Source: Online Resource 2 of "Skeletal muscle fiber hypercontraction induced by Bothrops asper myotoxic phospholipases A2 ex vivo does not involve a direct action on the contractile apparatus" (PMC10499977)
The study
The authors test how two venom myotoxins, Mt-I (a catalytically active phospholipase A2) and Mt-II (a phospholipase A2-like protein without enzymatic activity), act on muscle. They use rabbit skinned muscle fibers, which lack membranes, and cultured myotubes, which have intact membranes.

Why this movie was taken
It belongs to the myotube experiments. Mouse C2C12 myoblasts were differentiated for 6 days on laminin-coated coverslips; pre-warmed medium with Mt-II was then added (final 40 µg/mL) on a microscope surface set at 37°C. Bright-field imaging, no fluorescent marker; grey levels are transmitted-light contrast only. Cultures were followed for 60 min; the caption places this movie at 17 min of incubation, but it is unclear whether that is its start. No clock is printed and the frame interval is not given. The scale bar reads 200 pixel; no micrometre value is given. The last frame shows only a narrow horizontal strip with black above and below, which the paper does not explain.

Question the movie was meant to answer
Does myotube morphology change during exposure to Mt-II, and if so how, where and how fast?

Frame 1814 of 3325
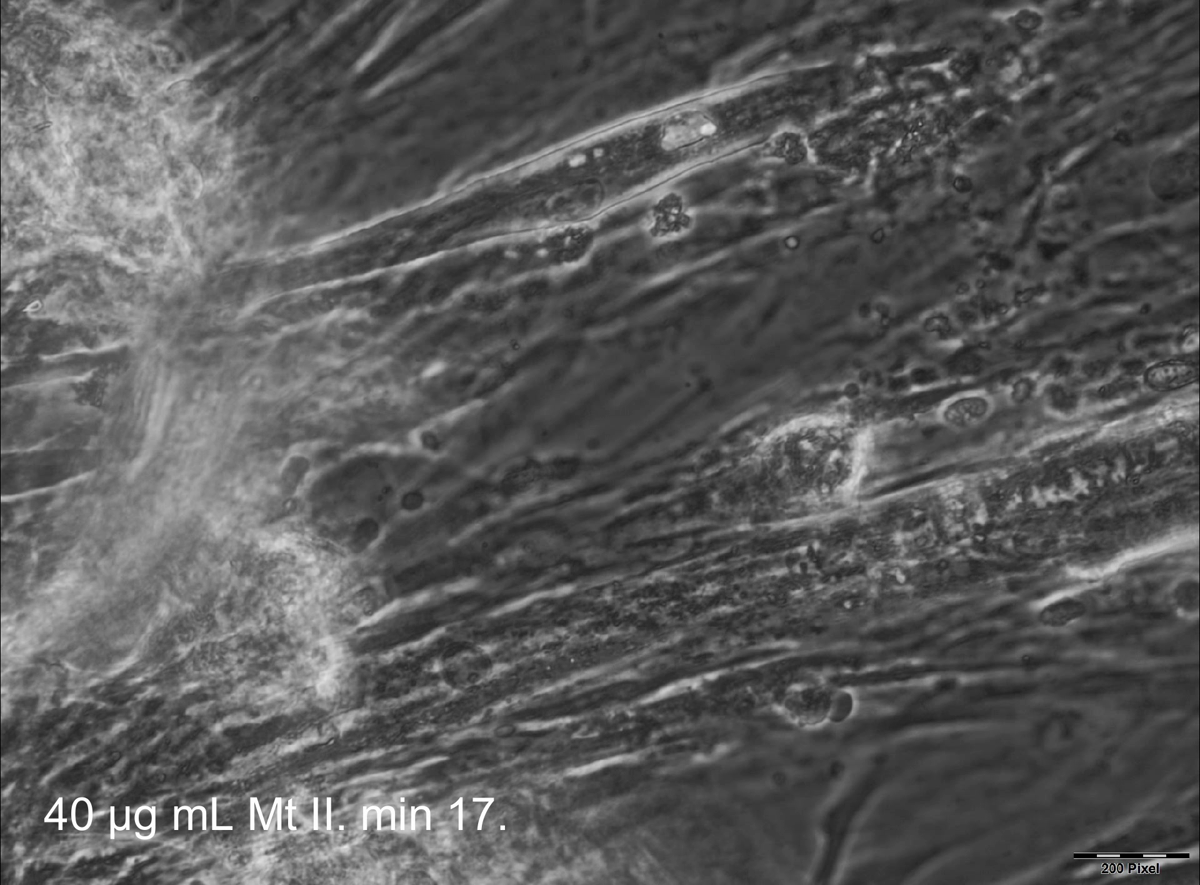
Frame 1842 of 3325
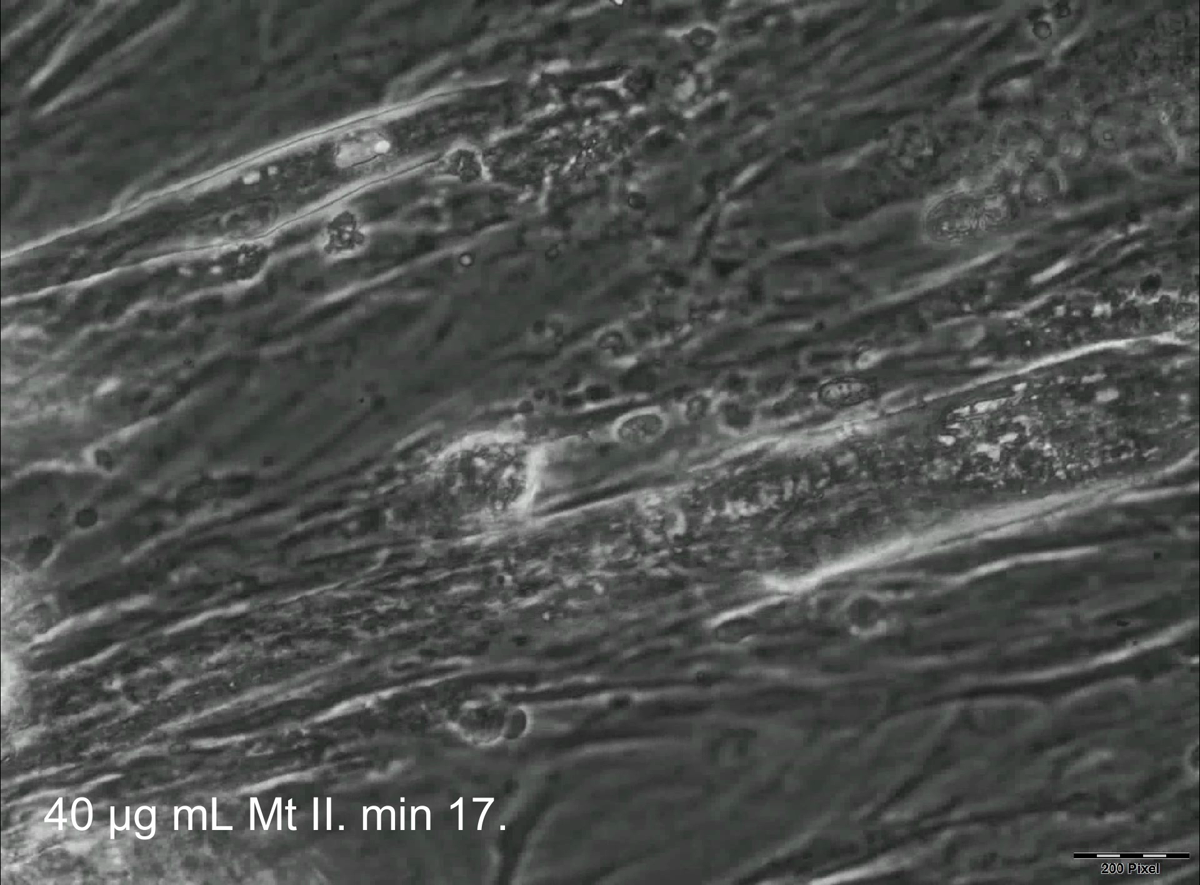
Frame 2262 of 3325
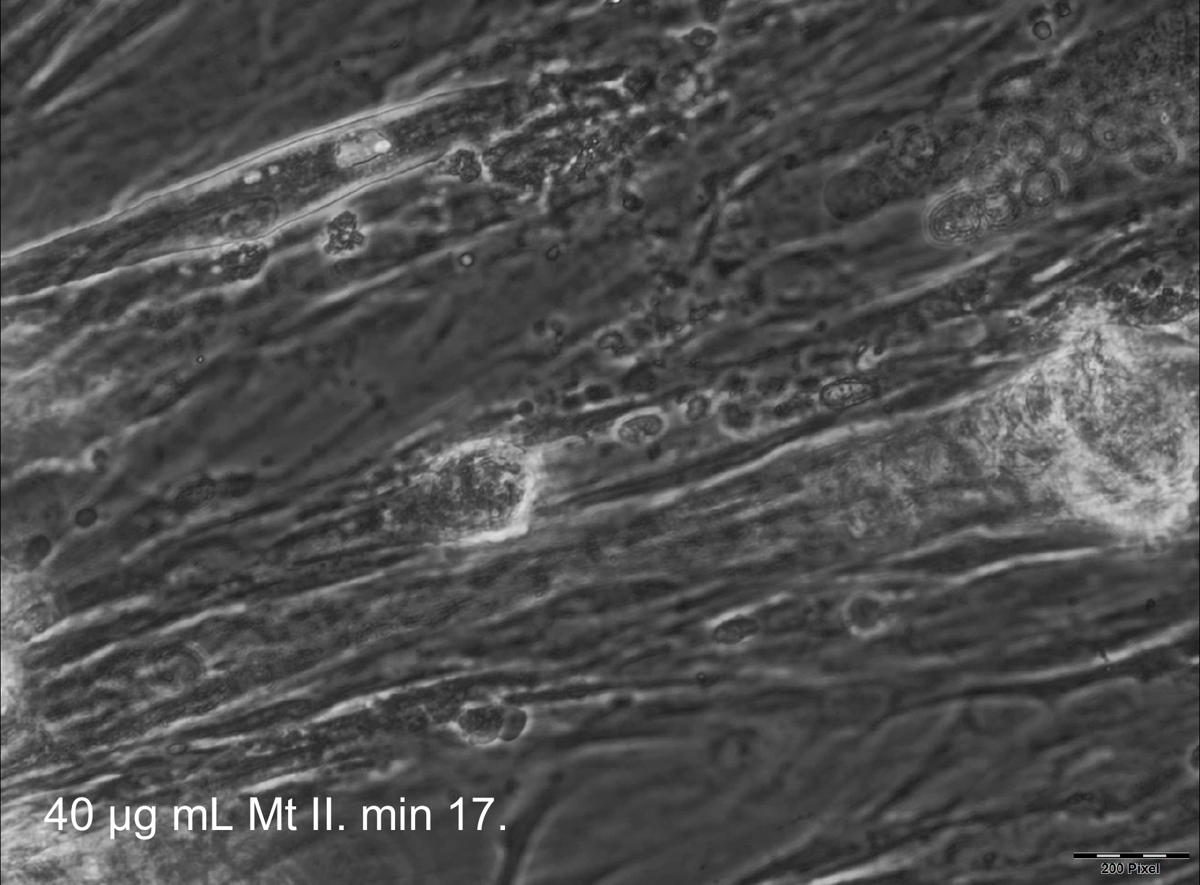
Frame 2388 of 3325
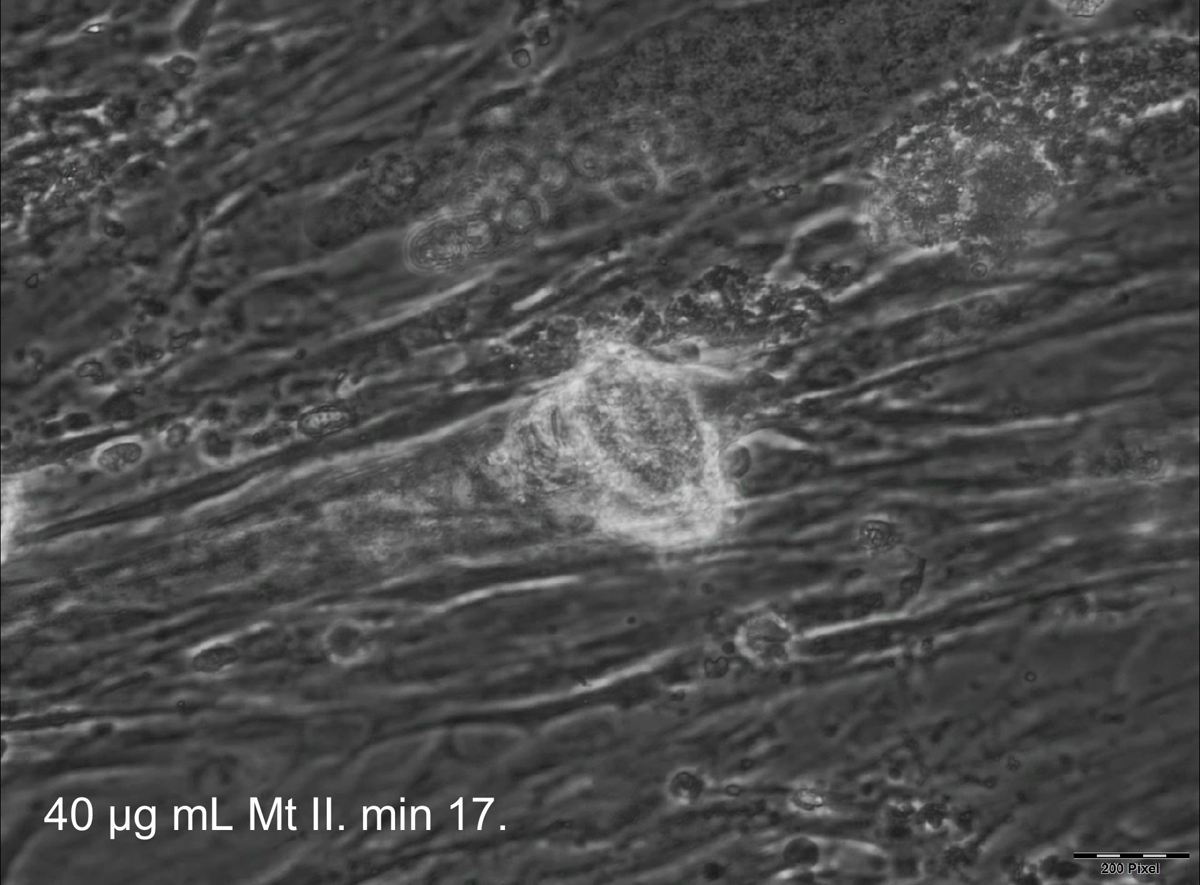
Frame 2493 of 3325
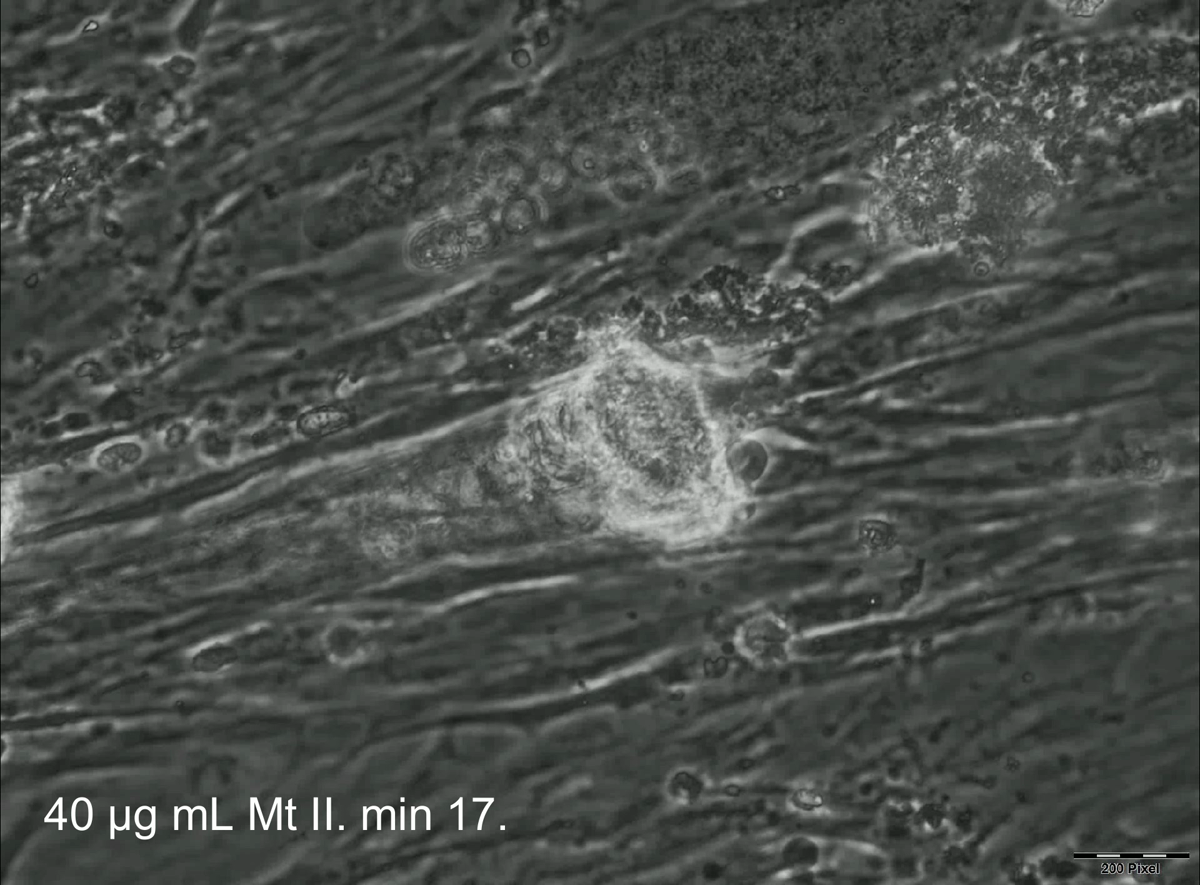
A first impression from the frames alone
Shortening crosses one myotube as a travelling front, and the segment ahead stays extended until the front arrives. In the frames a thickened, sharp-cornered shoulder forms near the crossbanded granules by 1987. It advances along the axis through 2082, 2176 and 2262. The bright granule cluster ahead stays almost still until it is taken up. Simultaneous calcium activation along the tube would shorten it everywhere at once, so this argues for local recruitment: regenerative calcium release, propagating membrane failure, or stepwise adhesion peeling driven by the growing clump. Which of these drives it is inference.

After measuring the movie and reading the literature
Poisoned muscle cells collapse by a travelling front
In both cultured muscle tubes that could be tracked after exposure to a snake toxin, the collapse was not simultaneous: a zone of shortening moved along the tube while the part ahead stayed close to full length until the zone approached.

The tests that would name the cause (calcium, membrane leak, adhesion, myosin inhibition, a toxin-free movie) cannot be run here. What follows is about movement only, in two tubes of one movie.

A myotube that hypercontracts could shorten everywhere together or piece by piece. I tracked texture along the tube of the finding in the stretch where the stage is still, with still neighbouring cells as references.

It shortens piece by piece. Material behind the bright shoulder travels at one common speed; 100-200 px ahead, it is almost still; the step between them moves along the tube. Following pieces of the tube itself, 10% shortening is reached at frame 1873 near the start and 2071 at the far side, in near-regular order, and most pieces end at 0.2-0.5 of their length. The granules ahead kept 90-100% of their spacing when the shoulder was already formed. This rules out both of the first reader's refutations: simultaneous shortening, and sliding without compaction.

A second tube does the same in the opposite direction: 10% shortening at piece 500-540 by frame 337, 420-460 by 547, 300-340 by 847, 100-140 by 1297, with some disorder between neighbours. That makes 2 of 2 trackable tubes. The minute-1 movie shows no shortening tube.

In the first-described tube the tail behind is being stretched, in 7 of 7 intervals. In the second tube the same test did not show it, so it is a 1 of 2 result. Much later the clump moves back over its path, by over 400 px relative to a still neighbour. I infer that the tail stayed attached and that the far hold gave way.

Local activation spreading along the tube fits best. Adhesion peeling on an already active tube remains open: the stretched tail speaks against its simple form in one tube only. Staged shortening alone therefore does not exclude simultaneous calcium, and bright field reports neither calcium nor adhesion. Speed in real units is unavailable: no clock, and shared jumps suggest dropped frames.

The source paper says that hypercontraction starts at one point and is followed by retraction along the axis, which covers the gist; its Fig. 6 shows end states only. A review describes focal retraction in myotoxin-treated fibres and proposes, untested, that hypercontraction expands damage. Left as new is the measured order of recruitment, with near-still material ahead. I score it a new, measured case of a known kind: real, small in number, mechanism undecided.

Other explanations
1. Adhesion peeling: the whole tube is active but stuck down and shortens as each piece comes loose (about 0.25). For: laminin substrate, sharp-cornered shoulders, abrupt later reversal of the clump. Against its simple form: the sliding tail of tube B is stretched instead of shortening; this evidence comes from 1 of 2 tubes, and a weak tail would escape it.
2. Snow-plough, a contracted mass piling up passive material (about 0.07). For: front and trailing mass move at nearly the same speed. Against: in tube B something ahead must pull against a tail under stretch.
3. Uniform shortening toward a fixed end (below 0.02): needs a linear profile and simultaneous shortening; both false in 2 of 2 tubes.
4. Drift, focus or splicing (below 0.01): neighbours still, steady sharpness, opposite directions in two tubes.
The first reader's argument that staged shortening speaks against simultaneous calcium is not secure, because rival 1 gives staged shortening with simultaneous calcium.

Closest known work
Nearest: PMC10499977 itself (passages read): focal origin and axial retraction stated for this movie. Left as new: pieces shorten in order, material ahead stays near full length, and the tail is stretched in one tube.
PMC11096208 (passages read): review of Lomonte 1994 intravital work, myotoxin causing focal loss of striations and slow retraction of myofibrils in opposite directions; proposes, untested, that hypercontraction tears neighbouring membrane and expands damage. Same: focal start, axial retraction. Differs: adult fibres in vivo, no tracked front in the summary. The 1994 paper was not opened.
PMC8484475 (passages read): Mt-II hypercontracts rat cardiomyocytes with calcium rise, largely precluded by a myosin inhibitor; whole-cell timing in what I read.
PMC13705572 (passages read): viper PLA2 on cardiomyocytes, calcium rise then hypercontracture, timed per cell.
PMC4188610 (word search only): no match for contract, wave or retract.

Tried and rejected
Stretch behind the front as a general feature: tested in tube A and not found. Early slopes there mean slight continued shortening, later ones are near zero; the fall in speed beyond axial px 920 may be tracking of static background, so it is not counted. My first report did not limit the stretch to one tube; it is now limited.
Outline crest tracing locked on to a static neighbour before about 2130. Late tail tracking below axial px 300 locks on to static stripes; only early values are used. The compaction factor from speed ratios (5-10) was unstable and dropped. Whole-field motion in Online Resource 1: 0-5% moving patches. Searches for travelling hypercontraction fronts found no match in open titles and abstracts only.

